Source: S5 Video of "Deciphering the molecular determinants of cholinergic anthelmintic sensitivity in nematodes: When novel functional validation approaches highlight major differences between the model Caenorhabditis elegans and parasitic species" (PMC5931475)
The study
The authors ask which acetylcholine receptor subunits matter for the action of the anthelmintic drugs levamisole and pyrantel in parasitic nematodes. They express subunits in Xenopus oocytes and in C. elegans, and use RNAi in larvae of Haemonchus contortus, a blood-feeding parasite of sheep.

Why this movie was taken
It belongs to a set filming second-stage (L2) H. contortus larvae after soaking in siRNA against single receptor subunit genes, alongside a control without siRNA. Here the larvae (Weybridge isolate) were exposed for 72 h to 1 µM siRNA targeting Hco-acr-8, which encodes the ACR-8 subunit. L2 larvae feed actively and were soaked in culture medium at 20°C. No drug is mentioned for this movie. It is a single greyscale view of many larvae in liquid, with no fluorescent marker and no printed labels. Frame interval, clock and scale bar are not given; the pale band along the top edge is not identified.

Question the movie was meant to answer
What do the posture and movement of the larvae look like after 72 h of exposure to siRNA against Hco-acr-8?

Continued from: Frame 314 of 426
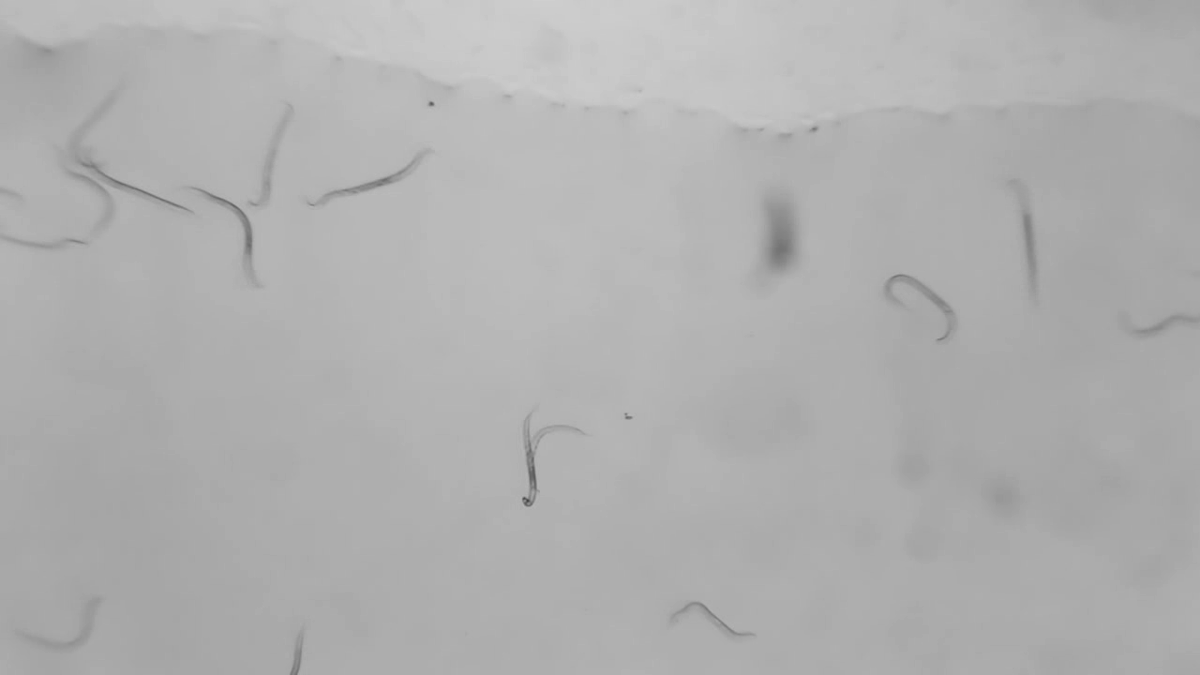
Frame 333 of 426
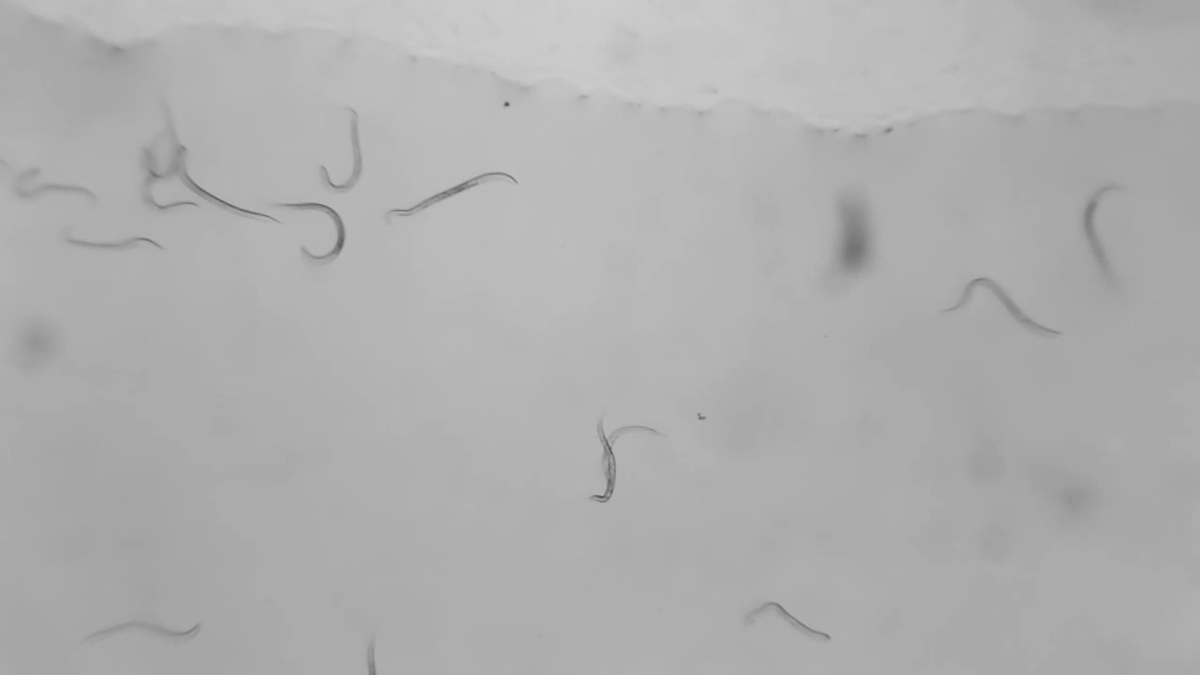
The upper-right larva recovers its alternation, but not at once. Its upper end first hooks over again toward the same side as its last half-stroke; only then does the body straighten and curve into the opposite C. Both muscle sides therefore contract in turn again, after one counter-stroke was skipped. Its neighbour relaxes its compact C from the lower end, which can be followed without a break as its blunt end: that end uncurls and bends outward first, and the tapered, hooked end turns outward later. If the blunt end is the head, drive is again starting there and the possible reversal was brief.

On the left, one larva swings from arch to opposite hook and back into a deep C, while another curls tightly against its overlapping partner, which stays gently arched. The central knot loosens, and two bodies show side by side, so it was not a fixed contracture; rolling may contribute. The bent larva near the bottom barely changes. Recovery from pauses again points to fluctuating drive, with ACR-8's contribution unresolved.

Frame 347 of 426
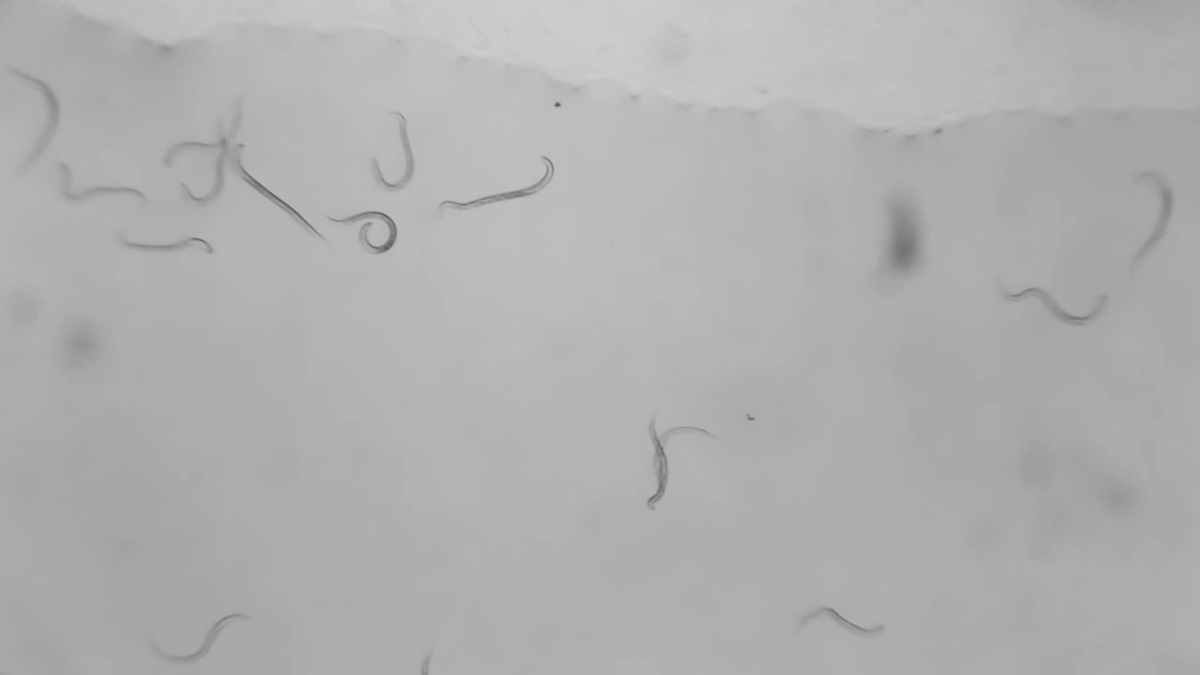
Motor drive in the larva beside the upper-right one now runs as a clear wave again. A bend starts at its lower, blunt end, turns that end upward and enlarges into a deep U in the midbody, while the older arch shrinks toward the tapered end, where a small counter-hook appears. Successive muscle regions are therefore active with opposite curvature at once, and the probable head leads again, although the tail's own small hook leaves some doubt. Its upper neighbour completes another half-stroke, straightening and then curving into the opposite C from its upper end.

On the left, one larva first loosens its hook, then quickly winds it into a closed ring: strong one-sided contraction, not yet shown to be sustained. The larva beside it mainly flips one end into the opposite hook, and the tight curl in the overlapping pair opens. The central pair barely changes. Strong contraction and propagation thus persist in some exposed larvae; spared ACR-8 or other receptors could support them.

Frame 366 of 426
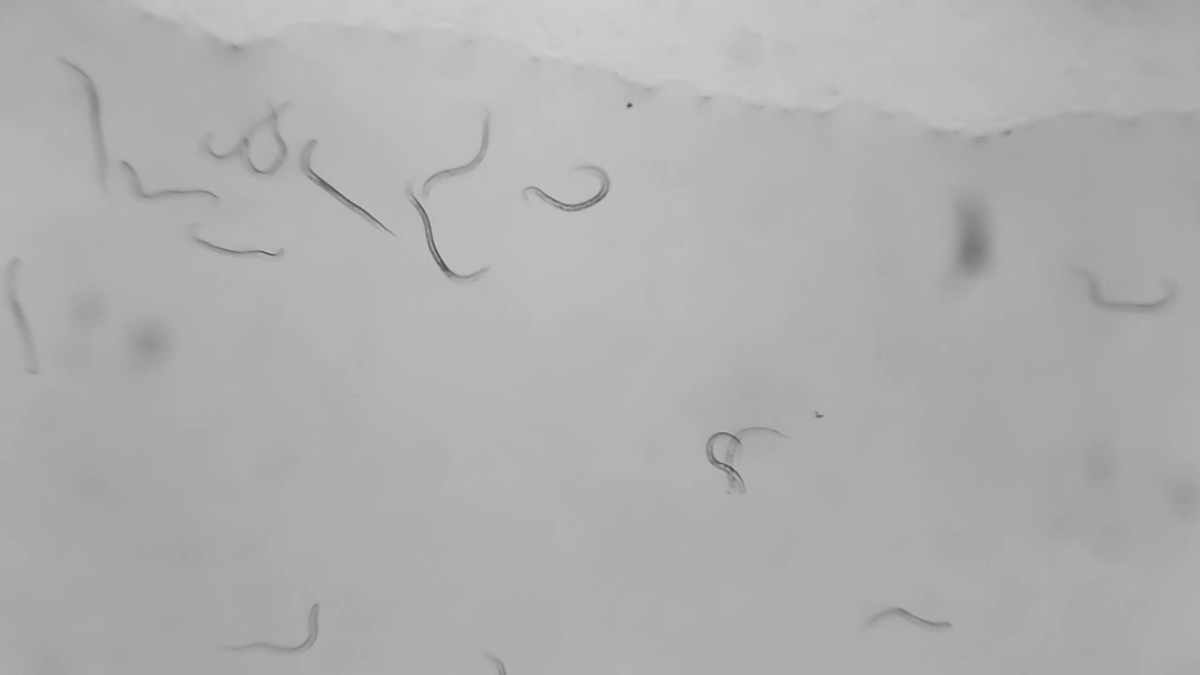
The larva that wound into a closed ring releases it, so that one-sided contraction was not sustained. Its coil widens, the curled end swings out, and that end then hooks to the opposite side while the body straightens into a J. Muscle along the inside of the ring must have relaxed as the other side took over, probably through paired acetylcholine excitation and GABA inhibition. The larva above it likewise unfolds its U from the lower end into an S.

In the central pair, two bodies lying side by side separate as one bends its upper end over and closes it into a loop. Loosening and re-forming supports active, reversible contraction over fixed contracture, although rolling may contribute. The arched body beside it barely moves.

The remaining right-hand larva's wave fades rather than running on: its deep U and arch flatten together until the body is almost straight, then it abruptly bends into a broad U on the same side, so alternation lapses here. Meanwhile the straight larva with one hooked end and the lower bent larva scarcely change, so the spread in vigour persists and cannot be tied to ACR-8 without the control.

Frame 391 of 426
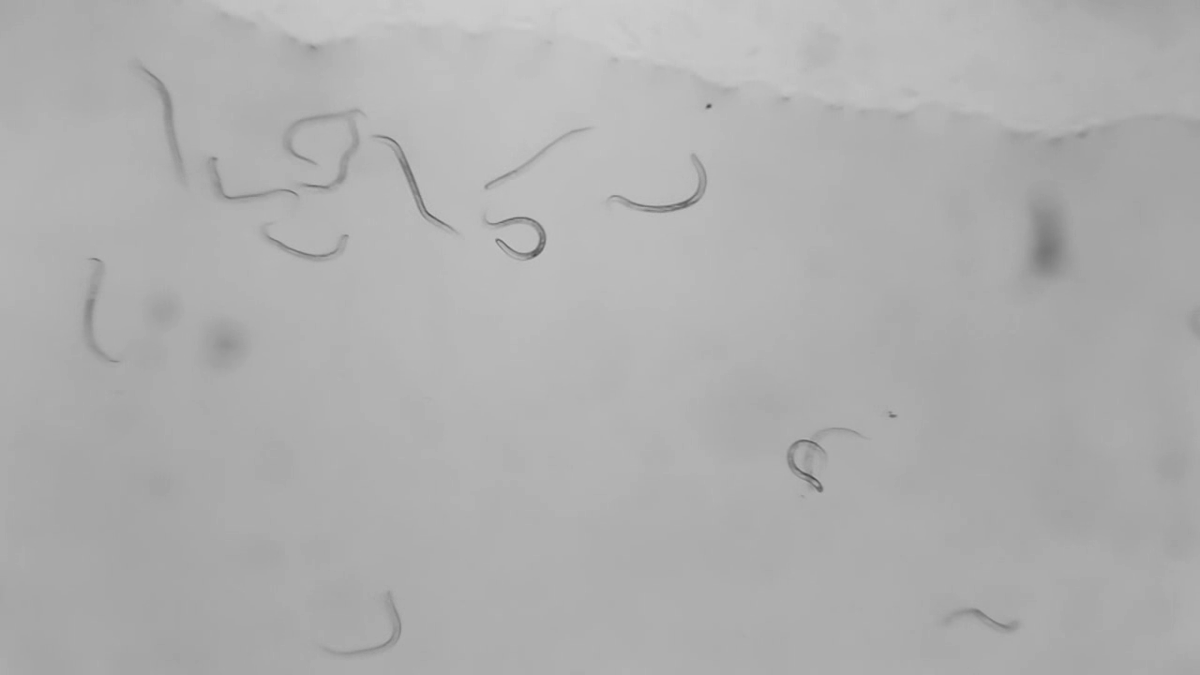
Rhythmic alternation is sustained in the active larvae: the free larva beside the upper group swings from a broad U through straight into the opposite bend and back to a U, and the isolated larva far below passes from a J through an S to an arch and back. The larva that had just uncoiled from its ring unbends its J, then its lower end sweeps over and winds into a nearly closed curl again. Deep coiling there is probably a recurring stroke phase, with strong contraction and then release, rather than spasm.

Low-output larvae also show drive. The straight-bodied larva finally reverses its hooked end and kinks near the other, so its stiffness was not fixed, though its midbody stays nearly straight. The overlapping pair untangles into separate wavy and hooked bodies. The central loop narrows slightly at its ends, while its arched neighbour and the lower right larva barely change. Alternating muscle drive thus survives exposure in several larvae, whether through residual ACR-8 or other receptors.

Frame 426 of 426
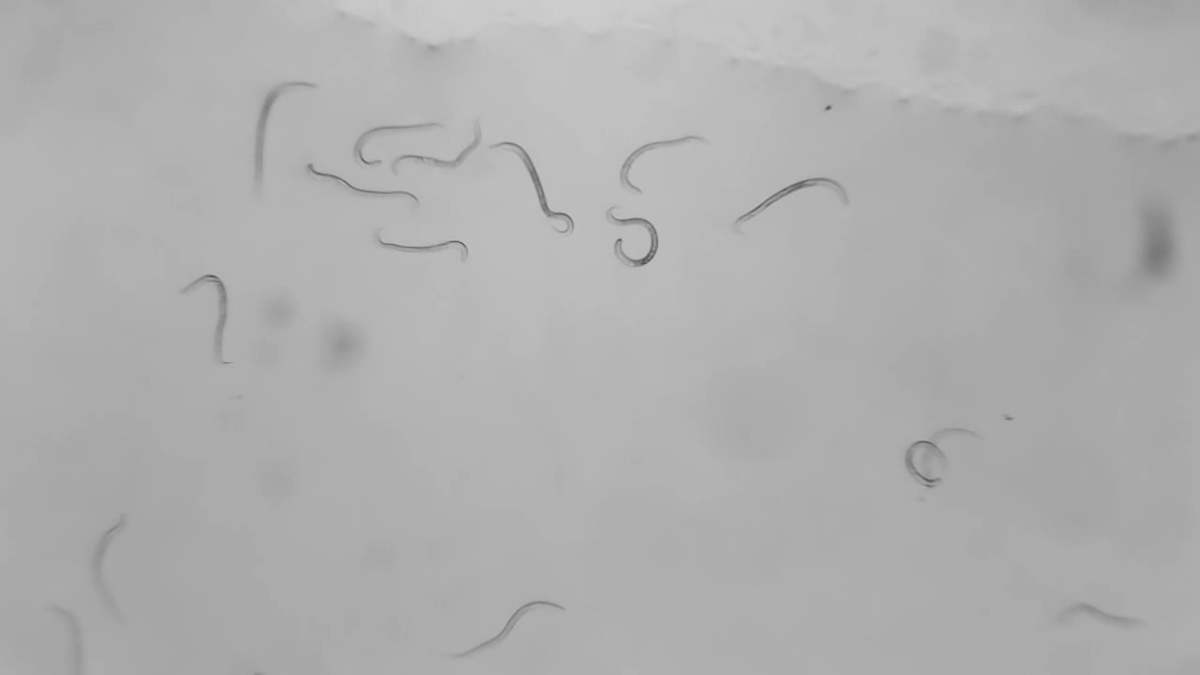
Motor output stays rhythmic in the active larvae to the end. The lowest free larva goes from J through S to an arched shape, returns to J and starts again, and the larva right of the upper group swings from U to the opposite arch, nearly straightens, then arches again. The curled larva uncoils through an S until almost straight, then winds up on the same side: its muscle releases fully, but this cycle is biased toward one side rather than an even alternation.

The straight-bodied larva gains drive at one end: its upper end bends deeply to one side, reaching toward the midbody, then swings fully to the other. Its other tip meanwhile curls into a tight little loop and keeps it, while much of the midbody stays straight, so alternation at one end coexists with a held contraction at the other. The central loop rounds out without opening, and its arched neighbour barely moves.

Overall, these siRNA-exposed larvae are neither uniformly flaccid nor spastic: vigorous waves, pauses, held coils and weak end-bending coexist. Residual ACR-8 or other receptors may sustain the waves; whether vigour is reduced needs the control.

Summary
In nematodes, cholinergic motor neurons excite body-wall muscle through receptors such as those containing ACR-8, while GABA relaxes the opposite side, so a pressurised body bends in waves. Real times are unknown because no clock or frame interval is given; the first ten frames are one repeated still.

From frames 10 to 125 a free siRNA-exposed larva reversed its curvature fully about every 22–23 frames, while others mainly bent their ends and one held a closed loop. By frame 186 bends travelled along the body in the active larvae, and frames 186–208 showed a complete cycle. At 208–236 a weakly bending larva recovered deep bends on both sides. At 272 one larva began a new bend before the previous one had left its body; by 301 a bend had started at its opposite end. A neighbour stopped alternating from about 264, was nearly straight around 301, and resumed alternation by 333. At 347 a larva wound into a ring, which opened by 366; it later repeated the curl. At 426 vigorous bending, held loops and straight midbodies still coexisted.

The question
Partly answered. After 72 h with Hco-acr-8 siRNA, posture and movement are mixed. Several larvae alternate between C-, U- and S-shapes with travelling bends (frames 186–208, 272, 333–347, 426), at about 22–25 frames per cycle in those tracked. Others keep straight midbodies or nearly fixed bends and move mainly their ends (frames 55, 109, 163, 208, 426). Some tight coils reopen (109, 347–366), but one larva stays looped for the roughly 140 frames it is in view, and another loop persists from about 366 to the end. The group is therefore neither uniformly paralysed nor spastic. Ground gained is small: one free larva moved about two-thirds of its length past debris in four strokes.

The movie alone cannot show whether the siRNA reduced vigour. The study's separate control movie without siRNA is also mixed: two active larvae cycled every 20–22 frames with similar bend depth, and another kept a hooked end and fairly straight midbody for most of some 200 frames. If the frame intervals match, rhythm in the active larvae is close to control. Too few larvae were followed, and at different magnifications, to compare the proportion that is weak; knockdown is not measured. Receptors lacking ACR-8 could sustain movement: UNC-29, UNC-38 and UNC-63 alone form a less sensitive acetylcholine receptor in oocytes (PMC10867575).

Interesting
1. Motor output fluctuates within individuals (208–236, 264–333). This could reflect intermittent circuit drive, normal pausing or neuromodulation rather than a fixed muscle deficit. The fluctuation is clear, its cause is not. Long timed tracking of control and treated larvae, followed by single-larva RT-qPCR, would test whether transcript level predicts pausing.

2. A straight midbody can persist while the ends bend (55–208, 366–426). Receptor supply or motor drive may differ along the body, or bends may fail to spread. I am moderately sure of the pattern but unsure of a mechanism; a similar larva in the control argues against ACR-8 loss as the only cause, and contact and viewing angle may contribute. Curvature maps of isolated larvae and in situ localisation of Hco-acr-8 could separate these.

3. One larva repeatedly coils to the same side (347–426). This might mean uneven dorsal–ventral excitation or inhibition, or an ordinary turning behaviour. Confidence is low, with one larva and few cycles. Scoring coil side against anatomical landmarks, with control siRNA and GABA-receptor knockdown, would test it.

